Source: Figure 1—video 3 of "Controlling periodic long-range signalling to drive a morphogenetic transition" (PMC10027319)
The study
The authors image and perturb cAMP signalling in populations of starved Dictyostelium (AX3) cells on agar, to ask how signalling patterns are produced and controlled during early development.

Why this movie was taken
To control where and when cells signal. Cells express bPAC, a light-activated enzyme that makes cAMP, and Flamindo2, a fluorescent cAMP reporter that gets darker as cAMP inside the cell rises (shown in grey). The population was already experiencing natural periodic cAMP waves. Small patches, marked by numbered boxes, were photoactivated once each: box 1 (green) at 4 min 40 s, 2 (orange) at 10 min 5 s, 3 (pink) at 14 min 40 s, 4 (dark blue) at 19 min 20 s, 5 (light blue) at 23 min 20 s. The operator chose each time relative to the preceding natural wave. Single panel, spinning-disk confocal, 10× objective. The movie starts 5 h after starvation; the printed clock (h:min:s) runs from 0 to about 3 h 1 min. Scale bar 100 µm.

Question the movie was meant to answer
How does the cAMP signal around each patch behave after photoactivation, does this differ between the five events, and what do the cells do afterwards?

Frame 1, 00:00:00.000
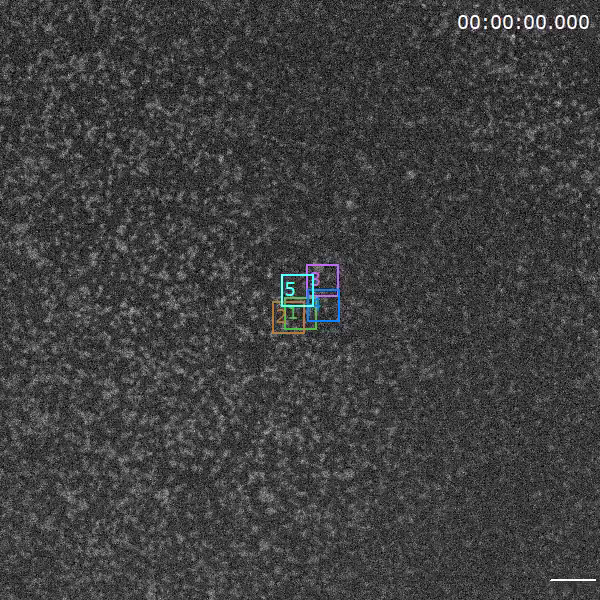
These starved *Dictyostelium* cells are still a dispersed sheet of individuals, with no streams or mounds, but they are already signalling collectively. In this species, extracellular cAMP binds the receptor cAR1 and activates the adenylyl cyclase ACA. The cell makes more cAMP and secretes it, exciting its neighbours, so the signal relays outward as a wave. Receptor adaptation then makes each cell refractory while phosphodiesterases clear the cAMP, which keeps waves travelling one way and spaced minutes apart. Cells move up the gradient as each wave arrives, and repeated waves gather them into aggregates.

Flamindo2 dims as internal cAMP rises, and here it is dim in a broad zone from the top centre down through the right side, while cells to the left and at the upper right are brighter. The dim zone is probably a natural wave in passage, though uneven cell density or reporter expression could contribute, and one frame cannot give its direction.

The boxed patches, each several cells across, lie near the edge of that zone and have not yet been illuminated. Light on bPAC will raise cAMP there without the receptor. The test is whether neighbours relay that pulse, which should depend on how far they have recovered since the last natural wave.

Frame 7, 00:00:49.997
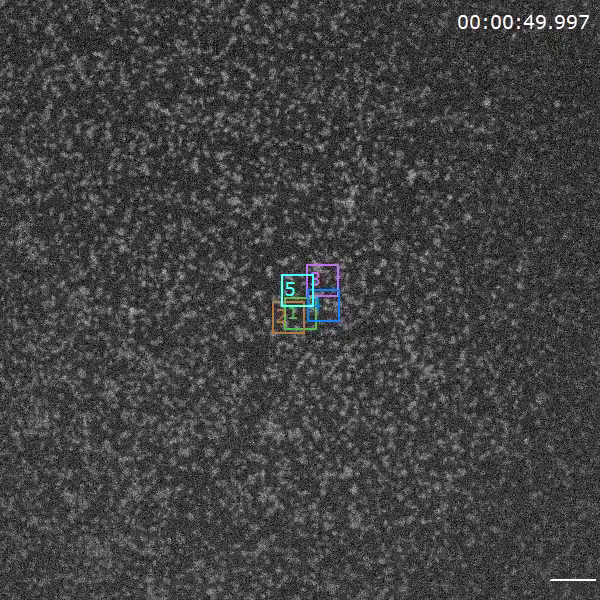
The cells are relaying a natural cAMP wave across the sheet, away from the left side and toward the right and upper right. This settles the direction left open earlier and rules out cell density or reporter expression as the main cause of the dim zone. At the front, the upper-right cells that were bright have dimmed, so cAMP has now risen in them, presumably as ACA responds to cAMP from their neighbours. At the back, Flamindo2 has brightened again around the boxes and well beyond them, showing that internal cAMP is falling as ACA shuts off and phosphodiesterase breaks it down.

The trailing edge moved a few hundred micrometres in 50 s, far faster than these cells crawl. Recognisable bright cells stay nearly in place, so the signal is travelling rather than the cells.

The boxed cells have just come through this wave and are probably still refractory. Unless another wave intervenes, box 1 will be lit about four minutes into their recovery.

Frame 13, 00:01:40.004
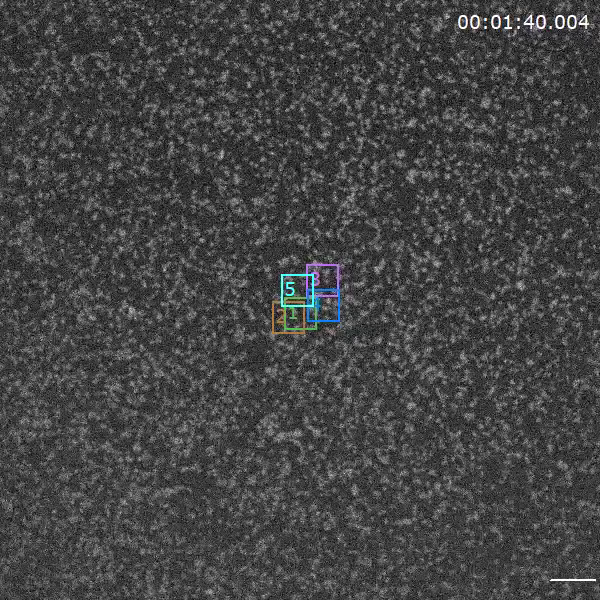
The natural wave has now passed out of view, and cells across the sheet have returned to low internal cAMP. Flamindo2 recovered in sequence: cells nearer the boxes brightened first, while those at the far right were still dim at 1 min 15 s and had brightened by 1 min 40 s. That order fits a wave back sweeping through at several hundred µm per minute, and no clear new wave has entered behind it. Recognisable bright cells again barely moved, so cAMP changed within them rather than new cells arriving.

Low cAMP does not mean the cells are ready to fire again. Flamindo2 reports the second messenger, not receptor sensitivity, and in this species resensitisation after adaptation takes minutes. Recovery is probably staggered too, with the left side ahead of the right because the wave left it earlier. The boxed cells have three more minutes before box 1 is lit, and the reporter cannot say how far their neighbours will have recovered by then.

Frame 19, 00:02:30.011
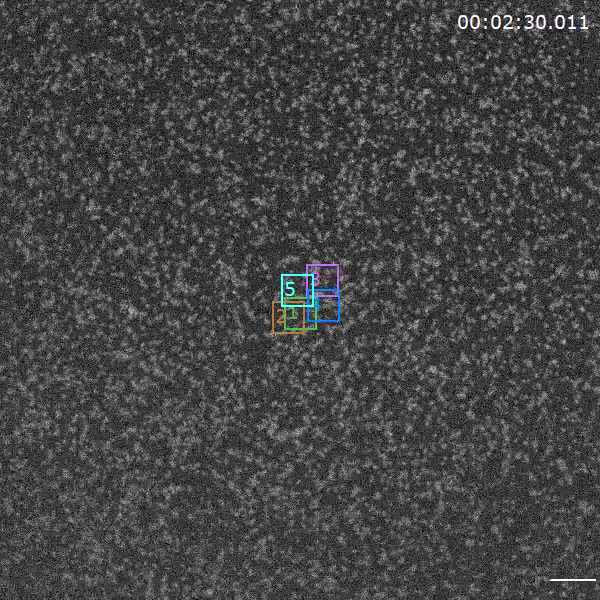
The sheet stayed between waves: Flamindo2 remained bright on every side of the boxes through 2 min 30 s, and no dim band entered from any edge. Internal cAMP has therefore stayed low for at least 50 s, and any spontaneous firing by single cells was too weak or too sparse to start a relay. That fits a population still resting after a wave, though quiet cells could also simply lack a stimulus, and the reporter cannot separate the two.

The cluster below the boxes and the bright spot to their left keep their places, so no net movement toward a centre shows here. In this species, cells lose direction once the wave's rising gradient has passed, and one wave carries them only a short way.

Underneath, receptors are probably resensitising while phosphodiesterase keeps extracellular cAMP low. Box 1 is still about two minutes from illumination, so this quiet period is a clean baseline for that pulse.

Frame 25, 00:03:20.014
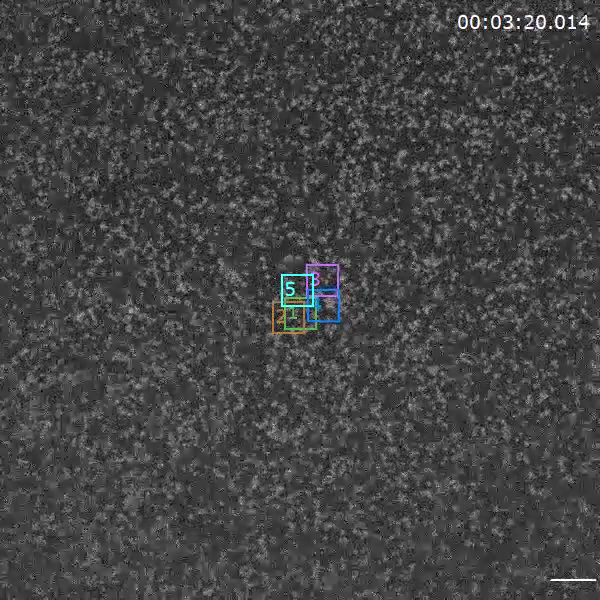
The cells are still resting between waves. At 3 min 20 s, Flamindo2 shows no coherent dim band advancing from any side, so internal cAMP has probably stayed low for about another 50 s. The signal is patchier on the left and below the boxes, but video compression has erased fine detail there, so I would not read those gaps as cells firing or a wave arriving. A weak or very local cAMP rise could be missed.

The bright groups to the left of the boxes remain where they were, giving no sign of net migration toward a center. That is expected if the cells have no fresh rising gradient to follow.

The unseen change is probably in excitability: cAR1 and its downstream pathway recover from adaptation while internal cAMP stays flat. Box 1 is 80 s from illumination, and its bPAC pulse will be the first direct test of how far its neighbours have recovered.

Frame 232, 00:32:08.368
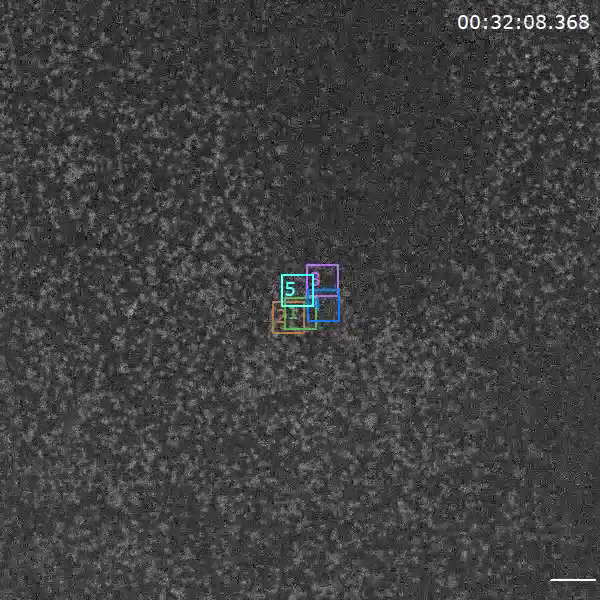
All five bPAC pulses drove local cAMP rises that neighbours relayed, but the fifth wave broke and became a rotor. After pulses 1–4, Flamindo2 dimmed around the lit patch within about 30 s, and the dim zone then spread on every side; the fourth wave ran outward at roughly 200–250 µm/min. Natural waves entered from the left or lower left at about the same times and merged with the triggered ones, leaving no free end.

After pulse 5, the dimming spread to the left and below, while cells to the upper right barely responded. This arc merged with another wave from the lower left, and by 25:53 the front had two loose ends, above left and below right. Each curled around a pivot of opposite sense. The left one turns clockwise about a point 150–180 µm left of the patches, passing below them at 28:43, the left by 30:00, above by 31:18 and the upper right by 32:08, with a period near 4.7 min. Its partner, to the lower right, turns anticlockwise.

Pulse 5 came soonest after its predecessor: 4 min later, and only about 3 min after neighbours last dimmed. Some were probably still refractory while others could relay, which would break a front. The last wave had reached both sides at nearly the same time, so why the upper right failed is unclear; uneven excitability, or extra cAMP from the wave on the left, are guesses. Relay alone has kept the rotation going since. The cells remain dispersed.

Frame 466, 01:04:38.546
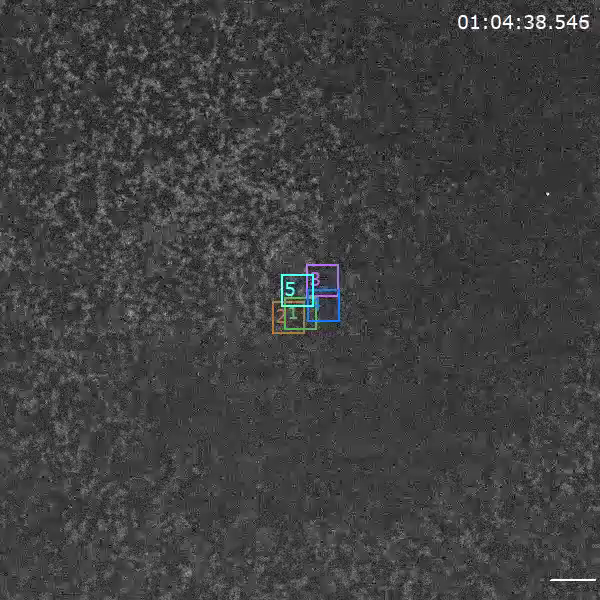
The clockwise cAMP rotor now organises the sheet alone, about 41 minutes after the last scheduled bPAC pulse, so relay keeps it going. Its anticlockwise partner moved away to the lower right and left the view by about 43 min. The clockwise pivot also migrated: it stayed about 150–180 µm left of the patches until roughly 42 min, then moved to about 300 µm left by 1:00. Flamindo2 dimming passes around this point from cells at its left through those above and at the right to those below. Because the rotor drifted while the cells stayed dispersed, the movement is of the signal rather than of a cell cluster.

The period has shortened from about 4.7 to 4.3 min. The cells probably recover excitability sooner: in this species, repeated cAMP pulses raise expression of signalling genes, including cAR1 and ACA, and wave periods fall from about 8 to 2–3 min during aggregation (PMC6478855). A faster rotor also resets its surroundings before slower sources can fire, consistent with no competing wave being clear here.

The cells remain a sheet, perhaps slightly clumped above and left of the boxes, with no streams or mound yet.

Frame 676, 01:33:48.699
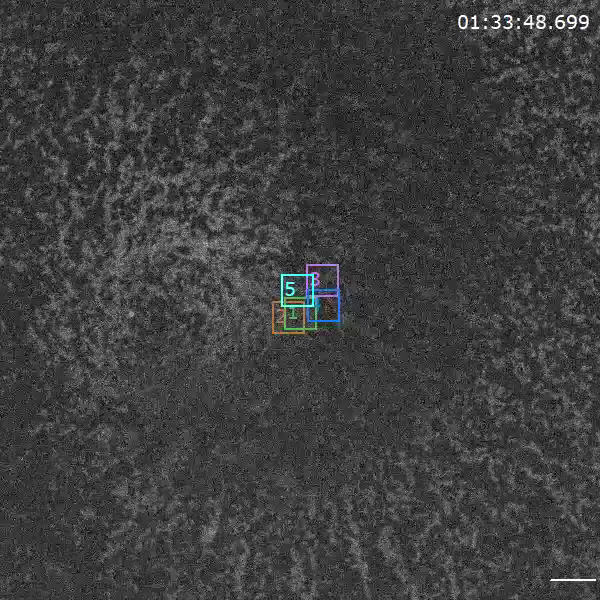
The rotating cAMP wave has begun to reorganise the cells themselves. Between passes of the wave, Flamindo2-bright cells now form short chains separated by emptier ground, most clearly below the boxes, where strands point inward toward the rotor. This marks the start of streaming. Each arm probably draws cells a short step up its rising gradient, toward the pivot, and repeated steps add up. In this species, ACA is enriched at the cell rear and streaming depends on it (PMC5445419), so followers line up head to tail, and cell adhesion then helps hold the files together.

Near the pivot, by about 1:30, cells have collected as a broad ring, densest roughly 150 µm from the centre, around a thinner core. Cells meeting the arm as it circles are probably drawn toward its path rather than straight to the middle.

The same clockwise rotor persists 70 min after the last scheduled pulse, with dimming passing from the left, over the top, to the right and below. Its period has shortened to about 4 min. The pivot has stayed about 300 µm left of the boxes throughout this interval, so chains are forming around a stable centre. No mound is visible yet.

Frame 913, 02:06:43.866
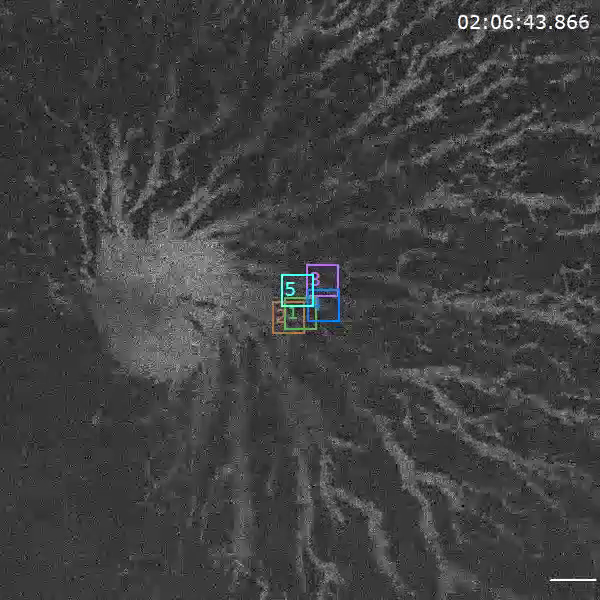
The cells have gathered into a dense aggregate fed by branching streams, so the rotor has turned a signalling pattern into tissue. Around 1:43–2:00, curved files still wound around gaps at the rotor core; those gaps have now nearly closed as cells moved in. The aggregate is about 320–340 µm across and sits about 300 µm left of the boxes, on the pivot. Cells therefore collected at the rotor core, not at the lit patches.

The wave still runs clockwise, now through packed cells: Flamindo2 dims across the aggregate from left, over the top, to the right and below, while bands travel outward along the streams. The period has fallen from about 4 min to about 3.1 min in the aggregate and 3.4 min in the streams, probably because cells recover faster as they develop.

Streams probably merge because cells follow cAMP from those ahead, while adhesion holds files together. They reach far to the right and below, but the far left is nearly empty, perhaps because its cells were already drawn in or lost to a neighbouring centre.

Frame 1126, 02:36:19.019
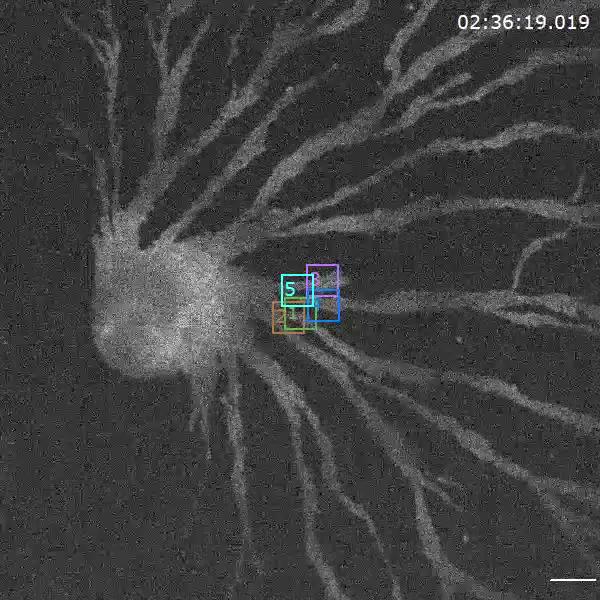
The cells have condensed from ragged, branching files into about a dozen smooth, thick streams that join one compact aggregate. The ground between them is nearly bare, so most stragglers have probably been recruited, and neighbouring files have probably merged as cells follow cAMP from those ahead and adhesion holds them together. Below the aggregate, the lower-left strands have gone or shortened to stubs, as expected if their last cells have entered.

The aggregate still sits on the rotor core, about 300 µm left of the boxes, and is only slightly wider but brighter. The incoming cells are probably packing and piling into an early mound, though a single imaging plane does not show its height. A stream now runs through the lit patches, with no sign of a second centre there.

Flamindo2 dimming still circles clockwise, repeating about every 3 min, so the rotor in the aggregate has hardly quickened since it condensed; the streams have caught up, from 3.4 to about 3.1 min. Around 2:17–2:22 a short second arm appeared briefly on the aggregate's left, and the wave then returned to a single arm. The rotor persists more than two hours after the last scheduled pulse, sustained by relay.

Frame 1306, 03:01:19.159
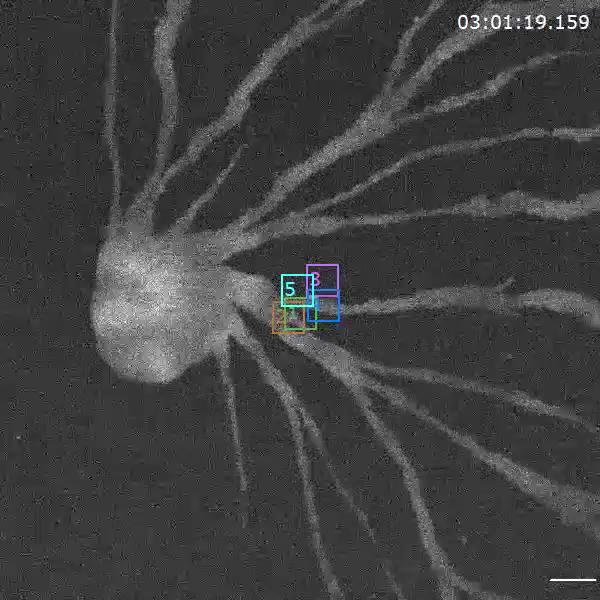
The aggregate is becoming a mound, while its internal cAMP wave changes from one rotating arm to several. Until about 2:40 one arm dominated; from about 2:43, two curved bands of Flamindo2 dimming followed one another across the mound, and by 2:54–3:01 two or three were often present together. They still sweep clockwise, from the mound's left over its top toward the right, but pass a given cell at irregular intervals, often about 2 min, while the streams are still crossed about every 3 min. Faster local firing therefore reflects extra arms rather than one rotor spinning faster. Multi-armed spirals also occur in another aggregate from this study and in tgrB1/tgrC1 mutant aggregates (PMC6478855). Here cells probably recover soon enough to carry more than one arm.

The footprint stays near 340–350 µm even as cells keep arriving; its edge is rounder and it looks brighter, so cells are probably packing and piling upward, though height cannot be seen here. No tip is evident.

Neighbouring files have merged: strands to the lower right now share one trunk through the lit patches. Two short streams, one above and one below the mound, now end in bare ground, as expected once their last cells move inward and no followers remain. The mound is still centred about 300 µm from the patches, over 2.5 h after the last pulse.

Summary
Starved *Dictyostelium* cells relay cAMP: receptor stimulation activates ACA, secreted cAMP excites neighbours, and adaptation imposes a refractory period. At 0–1:40 a natural wave crossed the dispersed sheet from left to right, and the cells then rested. Five bPAC pulses (4:40–23:20) each fired their patch and recruited neighbours. The first four spread as unbroken waves; the fifth spread on one side only and left two free ends, which curled into a clockwise and an anticlockwise rotor. The anticlockwise one left the view by about 43 min. The clockwise one drifted from about 150–180 to 300 µm left of the patches by 1:00, and relay alone kept it turning to the end (3:01).

Its period shortened from about 4.7 min at 0:32 to 4.3 min at 1:04, 4.0 min at 1:33 and about 3 min by 2:10, then levelled. From about 2:43 the mound carried two or three arms. Cells followed the signal: chains and a ring around the core by 1:33, a filled aggregate with streams by 2:06, and a rounding mound by 3:01. Chemotaxis up each arriving wave, together with adhesion, probably drove this.

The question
All five pulses evoked a response within about 30 s, so they differed in how the response propagated. After pulses 1–4 the signal moved out in every direction and merged with natural waves arriving from the left or lower left. After pulse 5 it moved left and down but barely to the upper right. The front was broken by 25:53 and had curled into a rotor by 28:43.

Pulse 5 had the shortest wait: 4 min after pulse 4, against 4 min 35 s to 5 min 25 s for the earlier gaps, and about 3 min after its neighbours last dimmed. That fits a pulse meeting only partly recovered cells. The movie directly shows the broken wave growing from this pulse. It does not show refractoriness, and without an unlit control it cannot exclude help from the natural wave it merged with. Afterwards cells streamed to the rotor core, about 300 µm from the patches, and formed a mound there.

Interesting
1. Pulse 5 failed toward the upper right, although the previous wave had reached both sides at nearly the same time. Uneven excitability or density could explain this, as could cAMP from the incoming natural wave helping the left side. I am sure of the asymmetry, not of its cause. Repeating the pulse at a range of delays, with and without an incoming wave, would separate these.

2. The rotor drifted about 150 µm, mainly between 42 and 60 min, before cells had visibly gathered. Its partner's departure, or a gradient in excitability, could have moved it. The drift is clear; the cause is a guess. Making pairs and single rotors by light would test it.

3. The rotor quickened as cells gathered. Faster recovery through development could explain this, or crowding, or a shrinking core. In this study's movie with a block at the core, the period still fell from about 5.0 to 3.75 min, so closing the core is not required. Blocking movement with latrunculin while imaging Flamindo2 would test crowding, though actin loss may alter signalling.

4. The late mound gained arms while the streams kept a period near 3 min, so some arms probably merge or fail on the way out. Imaging the mound's outer edge faster would show where.

